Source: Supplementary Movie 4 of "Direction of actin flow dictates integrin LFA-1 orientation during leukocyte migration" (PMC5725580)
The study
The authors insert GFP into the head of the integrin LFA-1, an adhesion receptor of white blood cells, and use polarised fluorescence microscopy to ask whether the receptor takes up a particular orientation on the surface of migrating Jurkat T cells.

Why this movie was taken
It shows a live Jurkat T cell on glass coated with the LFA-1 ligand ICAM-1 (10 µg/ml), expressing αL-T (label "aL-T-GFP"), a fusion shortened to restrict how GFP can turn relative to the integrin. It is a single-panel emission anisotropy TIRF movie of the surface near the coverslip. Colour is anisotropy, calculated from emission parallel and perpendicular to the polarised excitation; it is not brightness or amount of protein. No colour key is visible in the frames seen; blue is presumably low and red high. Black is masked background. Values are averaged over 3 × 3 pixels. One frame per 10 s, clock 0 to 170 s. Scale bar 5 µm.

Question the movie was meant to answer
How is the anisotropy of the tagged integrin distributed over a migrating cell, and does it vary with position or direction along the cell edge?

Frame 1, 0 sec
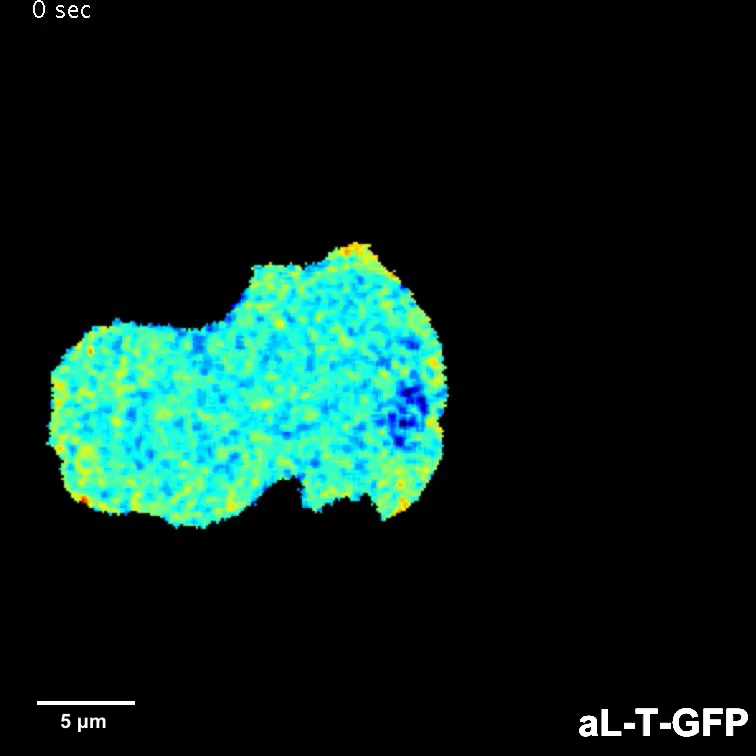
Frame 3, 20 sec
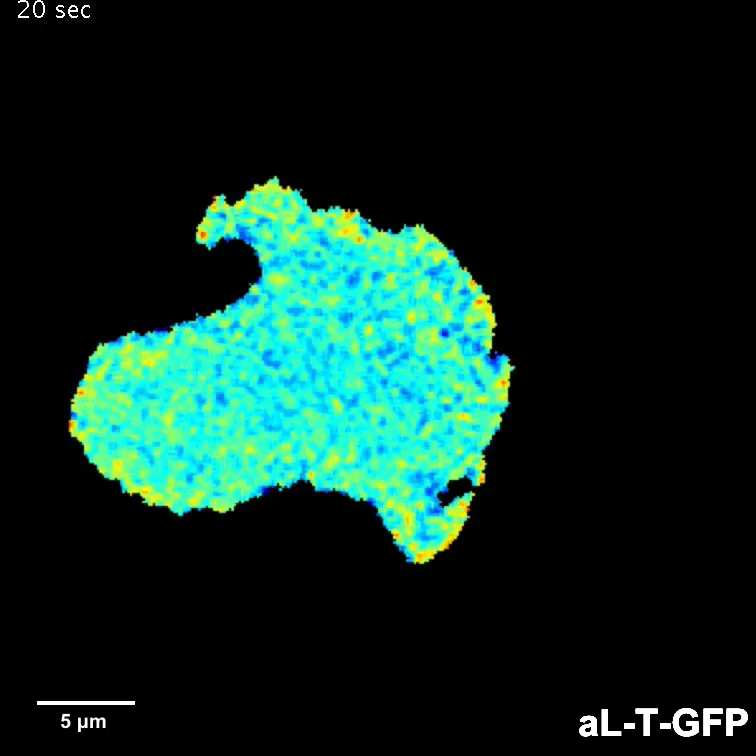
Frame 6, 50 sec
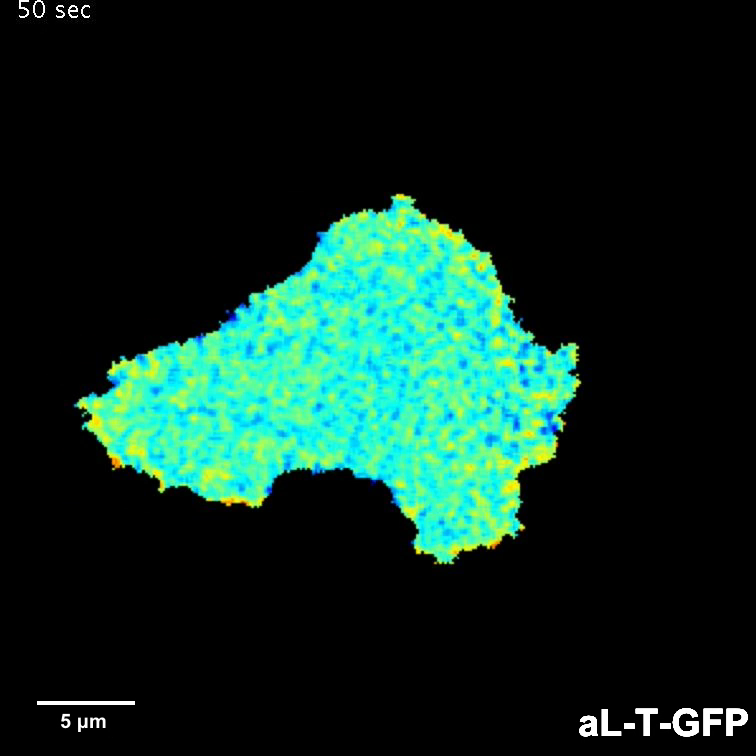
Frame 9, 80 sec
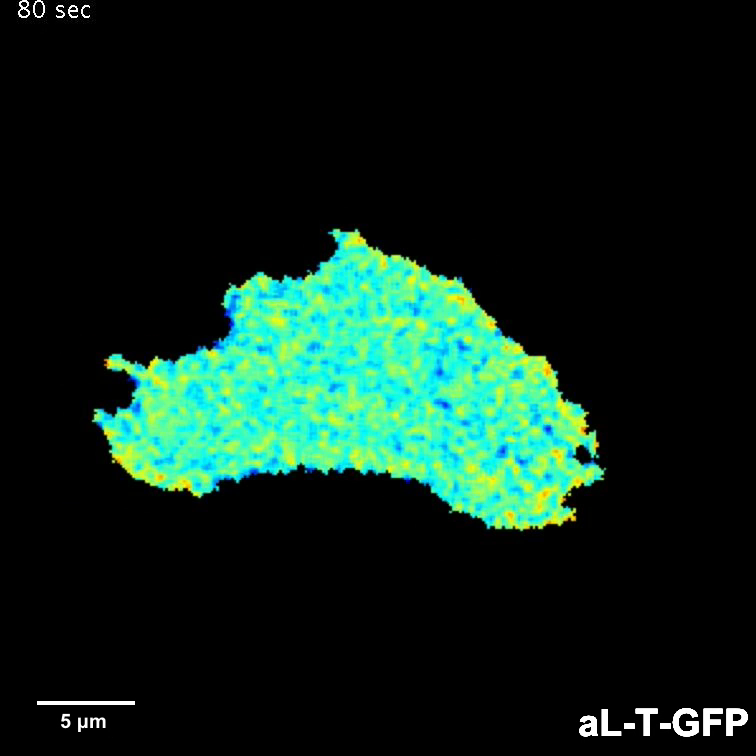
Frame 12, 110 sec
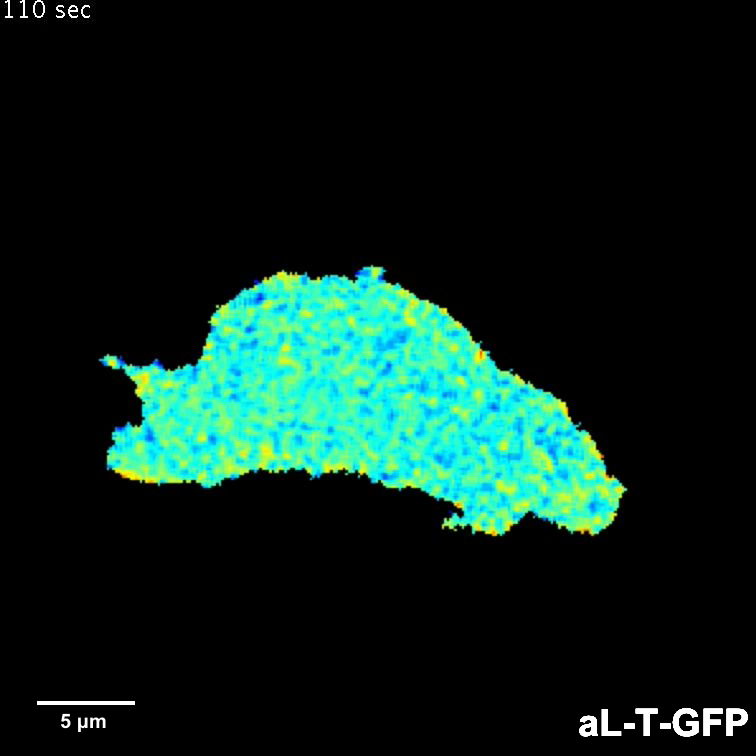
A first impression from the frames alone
The slow, anchored rear margin has higher anisotropy than the advancing front. Seen: until 130 s high values recur along the tail's outer edge, which moves little, and it averages higher than the front. From 140 s the strongest stretch is at the front pad. Established: LFA-1 at the T-cell rear is usually treated as an adhesion to be released, and alignment models focus on leading-edge flow. Inference: rear LFA-1 may be tilted by myosin-driven pulling against ICAM-1, so order could report load in general. The shift from rear to front at about 140 s could mean that the main load-bearing site moved. A fixed edge-facing bias or rear receptor density might explain part of it.

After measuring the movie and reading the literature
Tail's high signal mostly follows narrow cell shape
In the one crawling T cell available, the tail edge does read higher than most of the cell edge for the first 130 s, but no higher than the edge that is actually advancing, and most of the excess goes away once one allows for narrow parts of this cell reading higher wherever they are.

Anisotropy of a rigidly tagged LFA-1 was proposed to show that myosin load orders the receptor at the tail of a crawling T cell until 130 s, and that the load then moves to the front pad. Only one LFA-1 cell is available, and neither load nor myosin can be tested in it.

Against the claim: the tail does not exceed the edge that is really advancing (+0.5 colour units, positive in 10 of 14 frames, p=0.46), the pole-to-pole difference is smallest at the outer margin, and the tail retracts about 3.6 µm, so it is not anchored.

For the observation: the tail margin does read above the rest of the margin (+5.0, 13 of 14 frames), also when only edges facing the same way are compared (+8.7, 14 of 14). A cytosolic-GFP cell has no consistent pole excess.

The strongest single predictor I found is shape. Narrow parts of this cell read higher in 18 of 18 frames at three depths; with that included the tail term drops to +1.6 (9 of 14) and +0.4 (7 of 14) at two depths, and remains +3.6 (12 of 14) at the third. Cytosolic GFP has the same trend, weaker, and the paper's membrane-GFP example cell also has bright tips by eye. What makes narrow parts read high is untested. Because the tail is itself narrow, a real rear effect could be hidden in this correction, and left still exceeds right in 12-13 of 14 frames at two depths.

The change at 140 s is one event with four frames after it. I first took it for channel misregistration, because left-facing rims fall inside and outside the tail together. My own direction-matched test went against that: tail still falls and front still rises. It becomes inconsistent once narrowness is included, fitting a new narrow pad. A transfer of load is not excluded but not shown.

Myosin pulling finds no support: blebbistatin left whole-cell αL-T anisotropy unchanged while cytochalasin D lowered it. Tension in these cells has been tied to protrusions, and rear LFA-1 is described as low-affinity and weakly adhesive.

The paper appears to use this very cell in Fig. 4c-e but pools tail with the whole edge. What is left as new is a small remainder in one cell. Rear-segmenting the authors' existing movies, matched for width and direction, would decide it.

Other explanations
A. Myosin-driven pulling orders rear LFA-1 (first reader). For: tail excess survives direction matching (14/14); a part survives at 10-20 px (12/14). Against: blebbistatin did not alter whole-cell αL-T anisotropy (p=0.130, N=37 vs 9 cells) while cytochalasin D lowered it (p=0.003); no excess over the protruding edge; rear LFA-1 reported low-affinity and weakly adhesive. Whole-cell data do not exclude a local rear effect. About 8%.

B. The paper's orientation rule (θd about 97°, edges facing across a vertical excitation axis read high). For: left and right poles are raised and the top is not (-0.3). Against: other left-facing edges read 11.0 lower than the tail, 12/13 frames; direction-matched excess persists; my two-fold fit has no stable axis. About 12%.

C. Channel misregistration or edge background. For: one-sided edge bias in 21/21 control frames, strongest at the rim; the rim falls on left-facing edges inside and outside the tail at 140 s. Against: direction matching removes neither the tail excess nor the shift; similar one-sided amplitudes appear before 140 s (frames 9 and 12). I first favoured this for the shift; my own test went against it. Contributes; main cause of the shift about 15%, of the tail excess about 5%.

D. Load moved from tail to front pad. For: direction-matched front rise at two depths, 4/4 frames. Against: not consistent once narrowness is included; 1 event. About 12%.

E. Density or homo-FRET: within-cell intensity-anisotropy correlation centres near zero; little or no homo-FRET. About 5%.

F. Field-fixed gradient, as the tail is always at image left: none in control (+0.09 ± 0.77 per 100 px; here -1.75 ± 1.29), another field. About 5%.

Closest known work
Nearest: PMC5725580 (source, opened). Same cell and readout; edge and leading edge ordered more than the body, myosin inhibition without effect. Left as new: only a separate look at the tail, 1 cell, mostly accounted for by shape.
PMC5062559 (opened): β2 tension in migrating Jurkat cells correlates with protrusive edges, strongest about 2.4 µm behind them; passages read report no rear peak. Same cells and receptor; tension, not orientation.
PMC4136924 (opened): myosin IIa places low-affinity LFA-1 at the trailing edge; affinity, not orientation.
PMC8058417 (opened): ICAM-1 beads attach to 32% of leading and 5% of trailing edges; adhesion, not orientation.
PMC10355215 (opened): αV integrin and F-actin order in focal adhesions; F-actin order forms without myosin II but is enhanced by it. Other integrin.
PMC2994845 (listing only, not opened): calpain 2 and LFA-1 adhesion turnover.

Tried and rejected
My first reading that the 140 s shift is mostly image-direction bias: direction matching left most of it in place, so withdrawn. Whole-margin two-fold fit: amplitude 0.3-5, unstable axis. Edge motion: protruding 115.5, still 113.9, retracting 116.7, no clear link. Field gradient: absent in control. Front dark patch: strong only in frame 1 of the four checked. Literature searches found no direct report of rear LFA-1 orientation.

